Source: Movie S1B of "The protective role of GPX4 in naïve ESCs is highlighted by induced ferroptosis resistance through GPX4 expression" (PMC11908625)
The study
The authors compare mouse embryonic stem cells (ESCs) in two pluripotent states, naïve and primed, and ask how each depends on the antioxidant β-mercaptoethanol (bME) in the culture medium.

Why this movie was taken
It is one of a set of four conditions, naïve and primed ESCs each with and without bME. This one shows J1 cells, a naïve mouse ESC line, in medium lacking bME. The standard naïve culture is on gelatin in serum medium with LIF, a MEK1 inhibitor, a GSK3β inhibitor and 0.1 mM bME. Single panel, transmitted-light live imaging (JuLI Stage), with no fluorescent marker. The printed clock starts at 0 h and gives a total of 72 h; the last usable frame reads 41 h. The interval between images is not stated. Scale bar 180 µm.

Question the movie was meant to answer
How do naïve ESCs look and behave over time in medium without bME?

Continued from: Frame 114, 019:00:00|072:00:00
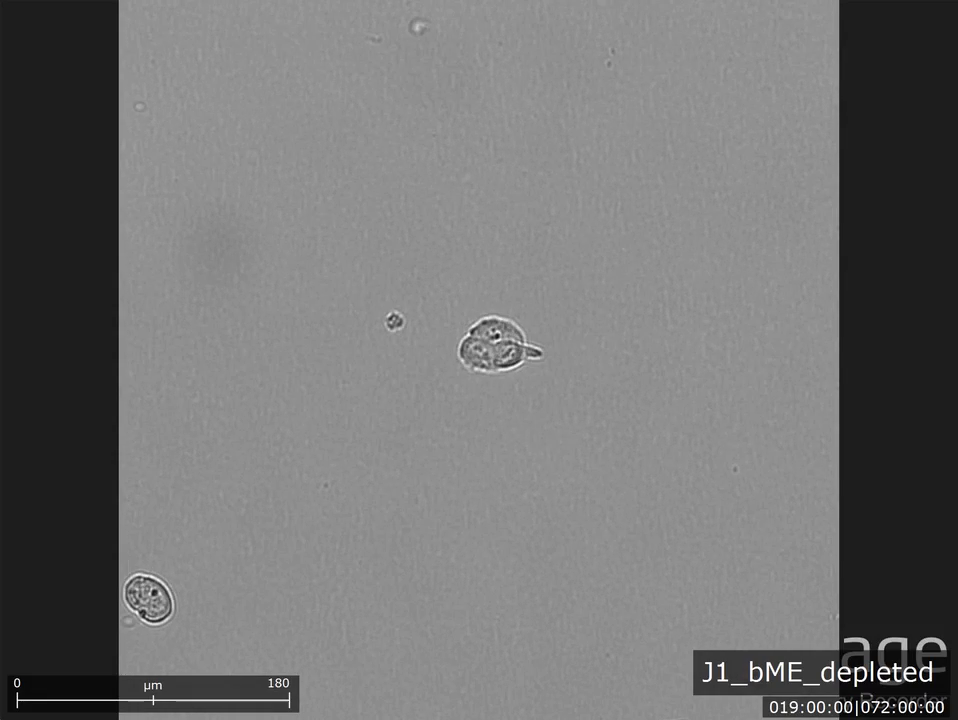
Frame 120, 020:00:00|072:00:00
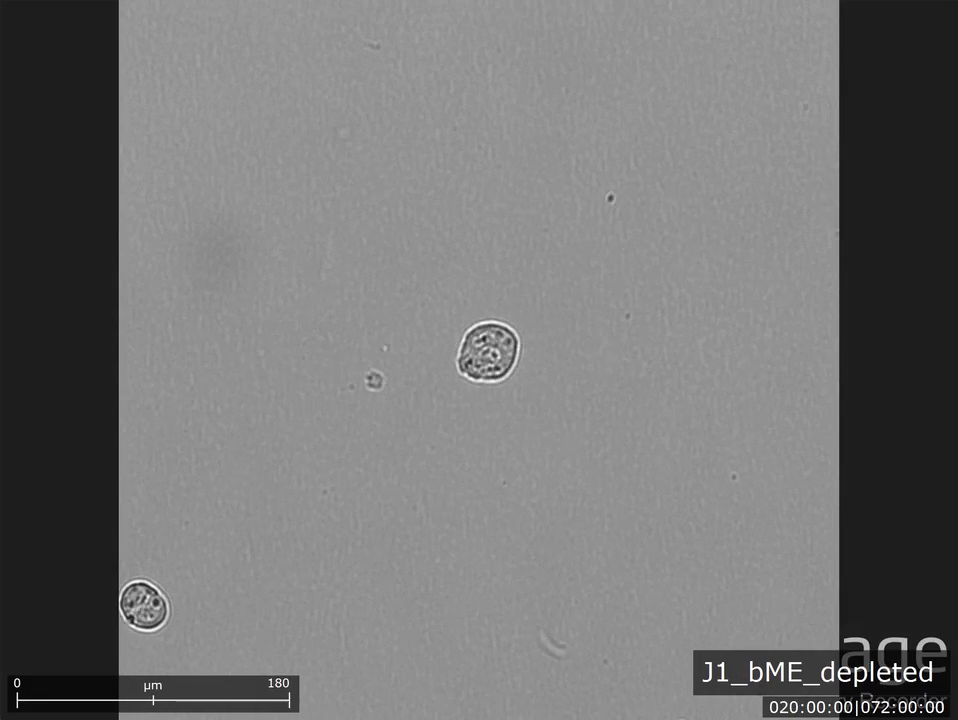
The central colony completes the compaction begun an hour ago, taking the rounded form that naïve ESCs favour. Its finger-like process is gone and its margin smooths into a near-circle about 41 µm across. The projected area is almost unchanged, so it has redistributed its material without obvious growth or cell loss. Cortical actomyosin around the cluster, with E-cadherin holding the cells together, probably rounds it this way. The finger has probably been resorbed, its anchored tip having let go, and the rear still holds its place. The compartment borders are no longer resolved among many dark inclusions, leaving the possible third cell unconfirmed.

A similar lobed body now lies nearly 40 µm from its previous position. If it is the same one, it is loose, which weakens its link to death in this colony.

The distant cell rounds further, keeping its inclusions and intact edge, and stays in place once a small shift of the image is allowed for. Weak attachment or approaching mitosis could explain the rounding; no division or lysis is visible.

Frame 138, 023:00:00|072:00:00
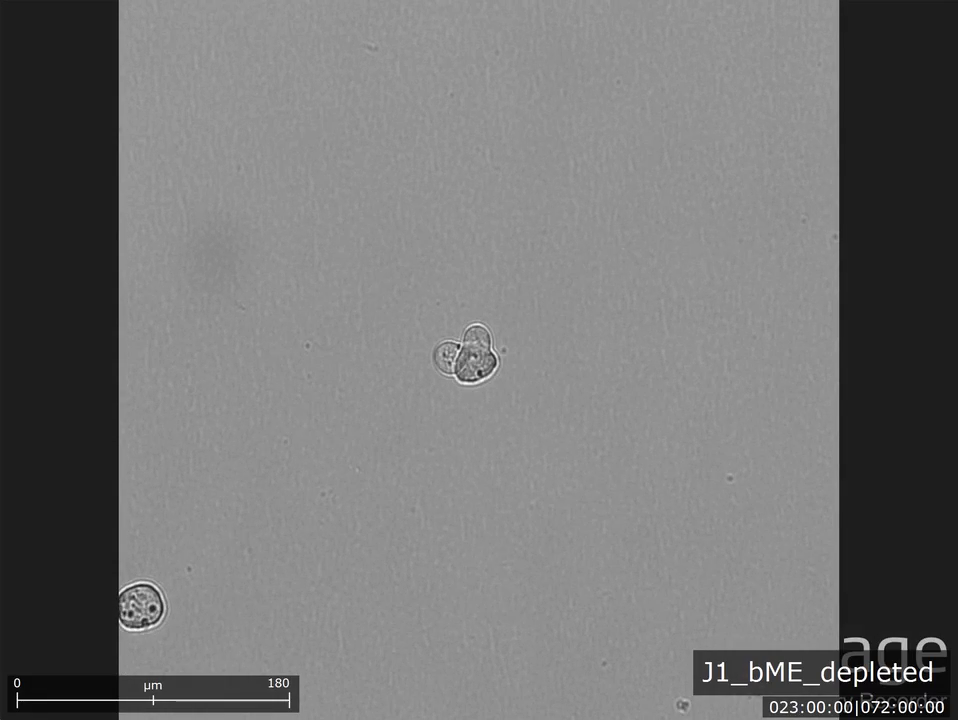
The central colony abruptly loses its compact form between 22 and 23 h, most likely because its cells are rounding up to divide, about 16 h after the first division. At 21 h it still pushes out a forward process and a small rear lobe, and a rounded body about 30 µm across is outlined inside it. By 22 h both projections are withdrawn, leaving a lumpy cluster with a curved internal border. An hour later two smooth, pale, rounded lobes, each about 18–24 µm across, flank a darker body about 27 µm wide.

Cells entering mitosis generally stiffen their cortex and let go of the substrate, and as they divide the poles can bleb outward, which would break a compact cluster into separate lobes. In the bME-supplemented companion movie, naïve colonies repeatedly break into similar rounded lobes for an hour or two, recompact, and continue to enlarge. Granules in one lobe, distinct borders and the little-changed total area fit separate cells better than swelling. Ballooning after membrane or ion-pump failure remains possible, so damage from lack of bME is not excluded, and no spindle or furrow is resolved.

The distant cell stays round, sharply refractile and undivided.

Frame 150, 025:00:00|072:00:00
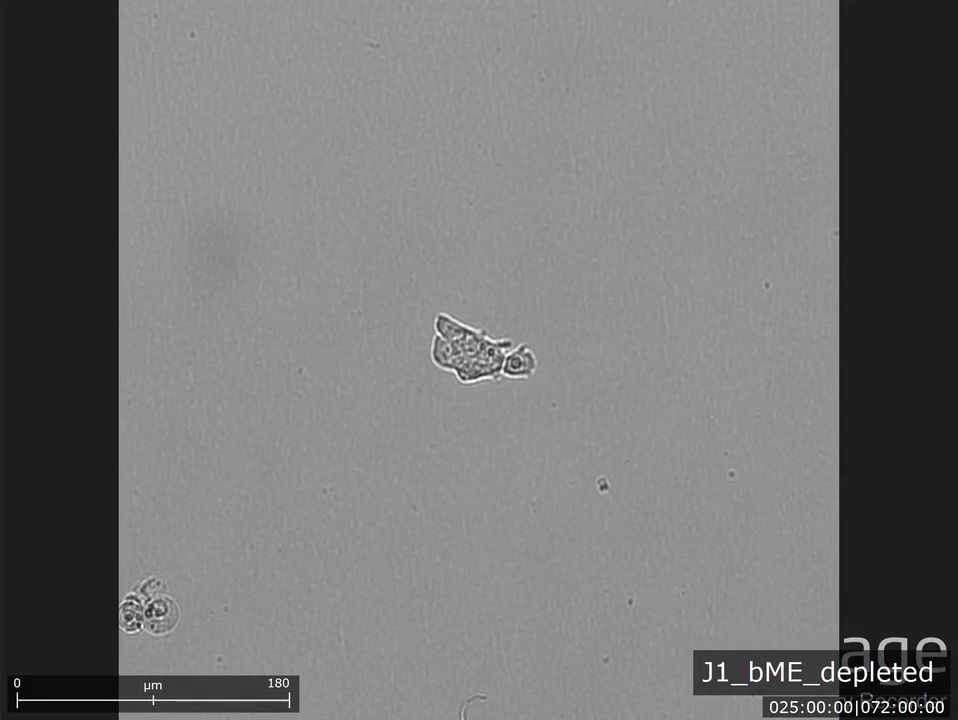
The distant naïve cell is probably dying, the strongest evidence so far that a cell here fails without bME. Between 23 and 24 h its intact, refractile outline breaks into several rounded bodies, most of them granular. By 25 h these are fainter, and one pale sphere about 24 µm across encloses a dark, shrunken core. Fragmentation resembles apoptotic blebbing by caspase-driven actomyosin, and the pale swelling around the core suggests membrane failure afterwards. It may have broken up on entering mitosis, but a successful division is unlikely, because the bodies fade instead of becoming firm, paired daughters. Some of them could come from the companion seen earlier. Glutathione loss could be the trigger, but isolation or ordinary death after seeding could be too.

The central colony instead stays active, in the way expected of cells leaving mitosis. At 24 h it extends a finger and a two-lobed outgrowth; by 25 h it flattens into an angular sheet about 48 µm long, with a roughly 21 µm body joined by a narrow contact. The founder cell spread just as quickly after its division at 7 h, and supplemented colonies push out similar fingers and lobes before recompacting. The attached body may be a new daughter or a cell migrating outward, though its ragged edge leaves early damage possible.

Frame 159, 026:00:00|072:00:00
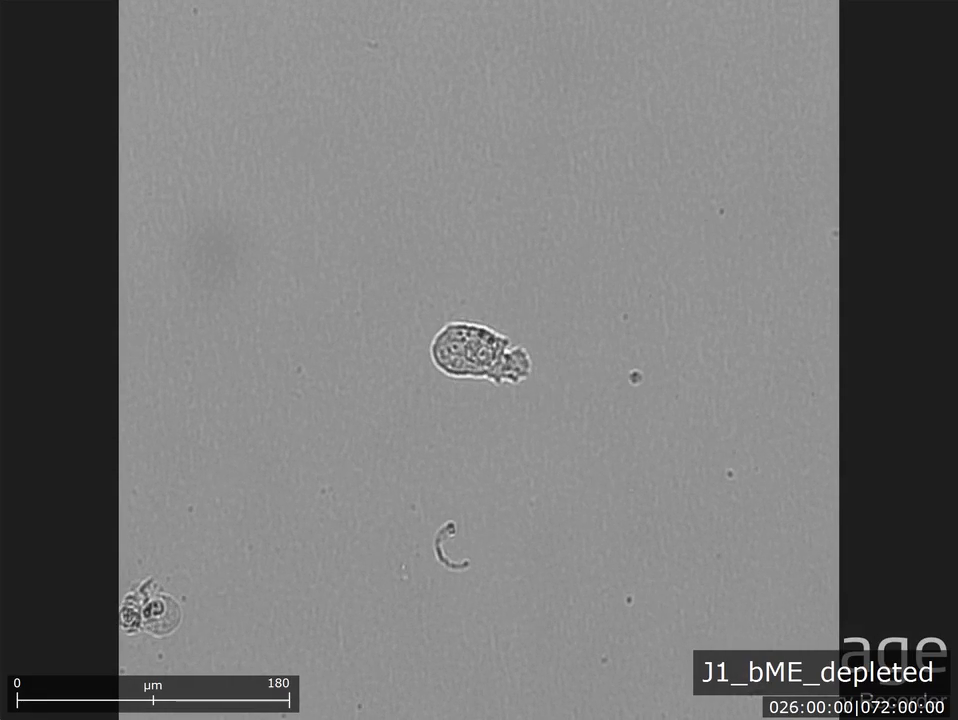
The central colony now splits into two behaviours: its main body compacts while the attached cell ruffles and renews its contact. The angular sheet draws in its upper lobe and corners to become a smooth, sharp-edged oval about 48 by 37 µm. Cortical actomyosin and E-cadherin contacts are probably pulling it together again, so these cells still control their shape. A rounded compartment with a central spot, perhaps a nucleus and nucleolus, shows inside, and dark inclusions line one margin.

The attached body, about 20 by 25 µm, loses its defined outline and central spot. It becomes granular, with small blebs along its edge and a broader contact with the colony. The widening contact favours a live cell being drawn back in, and supplemented colonies show similar ragged margins within a few hours of their cells dividing. Early apoptosis could look alike at this stage.

The distant cell's pale sphere fades further and swells from about 24 to 27 µm around its dark, condensed core. Swelling suggests water entering through a failing membrane, which strengthens the case for death, though whether lack of bME is the cause remains untested here.

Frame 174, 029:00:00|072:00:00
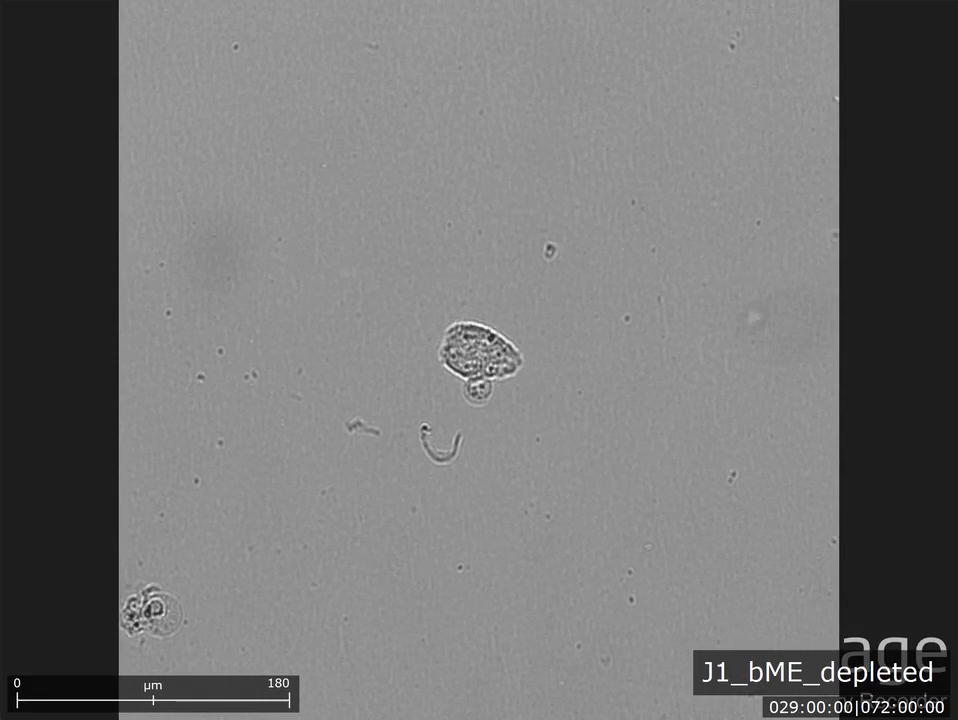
The central colony takes its ragged attached member back in, completing a recovery of its compact form. By 27 h the ragged body has become a smooth, blunt lobe, and by 28 h the notch beside it has filled, leaving a sharp-edged teardrop about 54 by 38 µm. Actin protrusions probably retracted as E-cadherin contact widened and cortical actomyosin compacted the group. Its overall length falls from about 65 µm without obvious growth over these hours.

Between 28 and 29 h a sphere about 17 µm across appears against the colony's flank, with a pale rim around clustered dark granules. The colony keeps nearly its full size but becomes lumpier and more angular. The sphere could be a large bleb, a small dying cell pushed out, or a loose cell that has stuck; the granular core makes a simple fluid-filled bleb less likely.

The distant cell stays a faded sphere around a dark core beside granular remnants, consistent with death.

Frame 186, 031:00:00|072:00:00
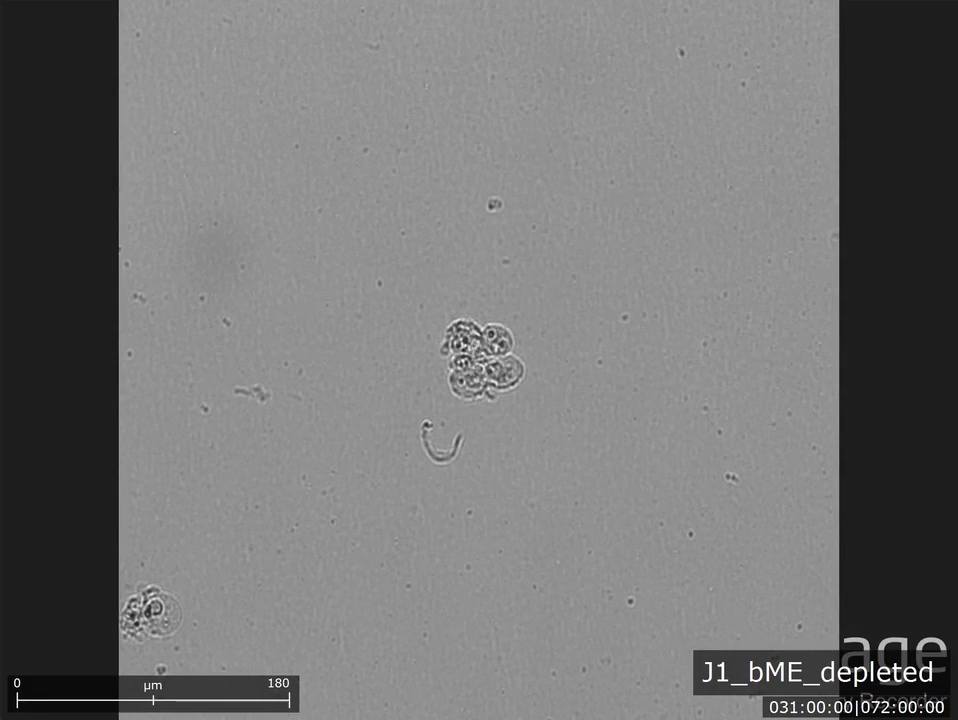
The central colony loses its compact form and is probably entering the same kind of breakdown that killed the distant cell, though the outcome is not settled. By 30 h its tight, angular outline gives way to four main rounded lobes with deep clefts, visible borders and a string of small granular bodies between them. By 31 h the lobes are more granular, the weak bright edge suggests lower refractility, and one carries a ragged, blebbed margin. Loss of E-cadherin contact and collapse of the shared actomyosin cable would let each cell round up separately, and caspase-driven cortical contraction would add the blebs.

If the lobes are cells, the founder has given at least four descendants, which fits a second round of division around 23–24 h; large blebs could mimic this count. The loosening comes about 7 h after that, so rounding for a further division could contribute: supplemented colonies loosen about every 8–10 h. Those colonies recompact within an hour or two, whereas here the lobes lose contrast and fray. Recovery remains possible. The sphere seen at 29 h is no longer distinct, leaving only a small fragment in a cleft, so it may have shrunk, broken up or been drawn in. The distant cell's remains do not change.

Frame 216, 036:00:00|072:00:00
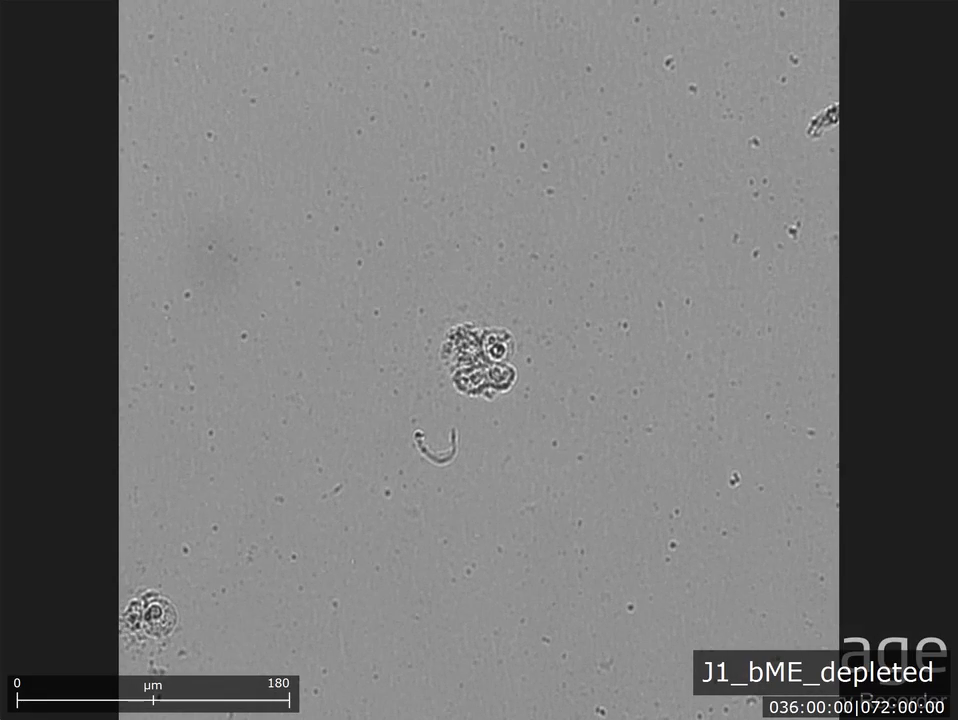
The central colony is now probably dying, because the breakdown seen at 31 h does not reverse as the loosening at 23 h did. Most change comes early: by 32–33 h, one lobe's contents have condensed into a dark, ringed core about 12 µm wide inside a pale rim, and the neighbouring lobe is shrinking from about 25 toward 20 µm. After that the group changes little, extends no protrusions and does not recompact, suggesting that its actomyosin and adhesion machinery has stopped working. By 36 h the blebbed lobe is a granular mass with a blurred edge.

The pale rim around a condensed core repeats the distant cell's end state, so both probably lost membrane integrity. The distant cell's own sphere now changes too: after holding at about 28 µm it fills with dark granules and draws in to about 25 µm by 36 h, as a leaking shell might when it collapses. Apoptosis followed by secondary necrosis fits the earlier blebs; ferroptosis after glutathione loss could also leave swollen, pale cells, and shape cannot separate them. Divisions before this collapse would fit gradual thiol exhaustion, but sparse seeding could contribute.

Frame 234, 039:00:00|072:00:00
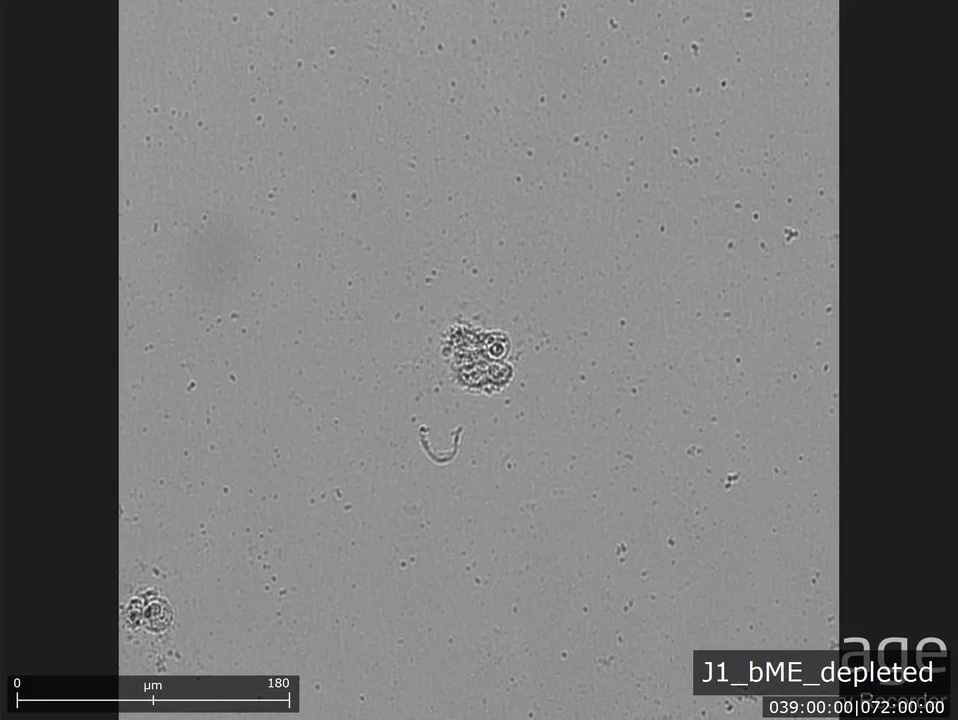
The central colony stays in its collapsed state and slowly disintegrates, which makes death much more likely than a pause. From 36 to 39 h it shrinks gradually from about 50 to 46 µm across. The two smoother lobes lose some of their crisp outline and turn more granular, while the blebbed lobe frays further and carries a small vesicle on its margin. No lobe extends a protrusion, recompacts or divides, so the hourly remodelling of the first day has ended. The condensed, ringed core keeps its place and size, as a dead, condensed remnant would.

Fine particles multiply across the field and are roughly half again as dense close to the colony as farther away. They probably include material shed through failed membranes, although loose debris also drifts everywhere; the supplemented companion field stays almost clear at this time. With no neighbours visible to engulf them, the remains can only break down slowly where they lie.

The distant cell's pale sphere goes on collapsing, from about 25 to 20 µm across, and turns granular throughout. No cell in view now looks viable, but this movie alone still cannot separate bME loss from the effects of very sparse seeding.

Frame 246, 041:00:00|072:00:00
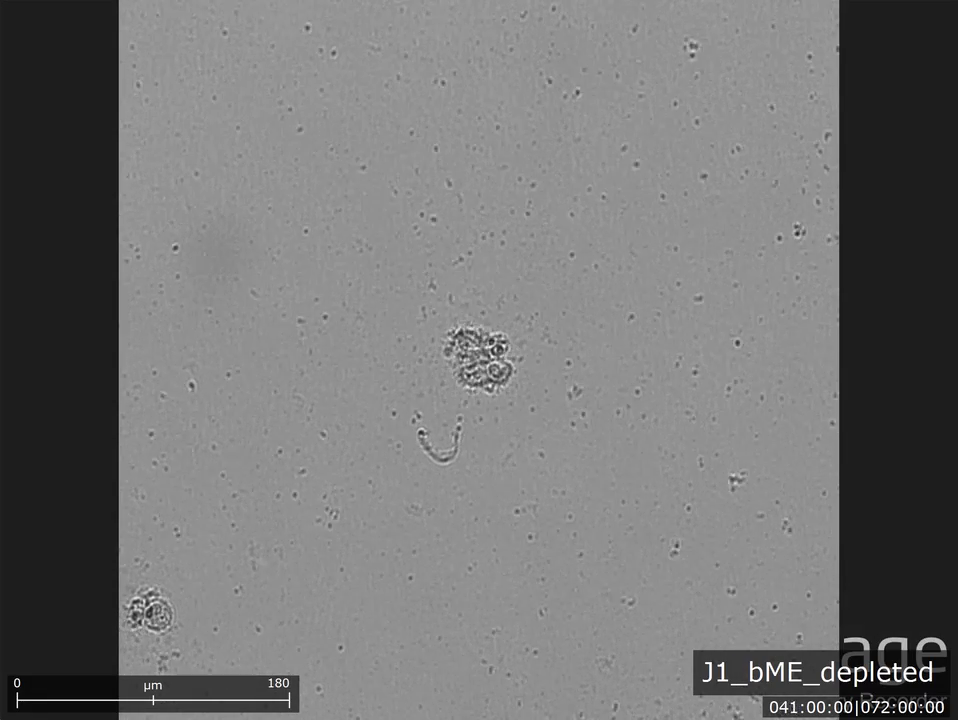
The central colony's remains go on breaking down with no sign of recovery. The condensed, ringed core that I described as stable at 39 h is slightly smaller by 41 h, about 10 µm across, and its pale rim is less distinct; the smaller dark body beside it has been there since about 31 h, so it is not a fresh fragment. The enclosing membrane may be failing further, although a small focus shift could alter how the ring looks. The colony otherwise keeps its size and ragged margin, and no lobe protrudes, recompacts or divides. The distant cell's sphere stays collapsed at about 20 µm and shows no further clear change.

Over these 41 h, naïve cells without bME could attach, crawl, compact and divide, probably in two rounds in the central lineage, but probably none in view survived. In the bME-supplemented companion movie, also very sparse, all four founders were still forming growing colonies at 41 h, with five- to eightfold more projected area than at 1 h. That makes seeding density alone a weaker explanation and fits a delayed failure as thiol reserves dwindle, but two founders against four cannot prove the cause or separate apoptosis from ferroptosis.

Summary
Naïve ESCs build domed colonies through division, E-cadherin adhesion and actomyosin compaction. Other work shows that bME helps cells obtain cysteine for glutathione; without it, they rely on cystine uptake and their own synthesis. Two founders were in view at 0 h. The central one briefly gripped the gelatin at 4 h and divided between 6 and 7 h. Its daughters joined by 9–12 h, spread and crawled forward at 15–18 h, then drew their front back and recompacted by 20 h. At 23–24 h the colony broke into rounded lobes and fingers, most likely a second round of division, and recompacted by 26–28 h. The distant founder never clearly divided; it had roughly doubled in volume by 19 h, perhaps by joining a small companion, and broke up between 23 and 24 h. One part swelled into a pale sphere around a dark core, which collapsed after 33 h. The central colony separated into about four lobes at 30–31 h, condensation followed by 33 h, and the remains decayed until 41 h. Delayed collapse would fit thiol exhaustion, but redox state was not measured.

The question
The movie answers partly. Without bME, these naïve cells looked healthy at first: one divided (7 h), and its progeny spread, crawled and compacted (12–20 h) and probably divided again (23–24 h). They did not sustain a growing colony. The distant cell was fragmented by 24–26 h, and the central group broke down from 30–31 h without later recovery, leaving granular remains at 41 h. Both lineages therefore probably died, though no viability dye confirms this. In the supplemented companion movie, all four founders were still growing as colonies at 41 h, with five- to eightfold more projected area than at 1 h, so the contrast supports a need for bME. Two sparse founders against four, in single fields, cannot prove it. Nothing usable after 41 h was seen, and comparison with primed cells needs the other movies.

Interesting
Supplemented colonies also break into rounded lobes about every 8–10 h and recompact, so loosening alone is not damage. Here the loosening at 23–24 h reversed, but the one at 30–31 h, about 7 h later, did not. The cells may fail as they near another division, when remaining thiols are shared among more cells; in cystine-starved HeLa cells, cell-cycle progression promotes ferroptosis (PMC9139961). Confidence is moderate for the sequence and low for the cause. Adding bME back at set times, with live glutathione and cell-cycle reporters, would test it.

The distant founder died about seven hours before the group collapsed. Neighbours may protect each other by sharing cysteine or through adhesion, or the founders may simply have differed. Confidence is low with two lineages. Survival could be compared across seeding densities, with and without E-cadherin blocking.

Both lineages ended partly as condensed cores within pale rims, and the distant one first swelled and later collapsed. Apoptosis with secondary necrosis or ferroptosis could do this; confidence is moderate for membrane failure and low for pathway. Caspase and lipid-peroxidation reporters, propidium iodide, and rescue by ferrostatin-1 or a caspase inhibitor would distinguish them.

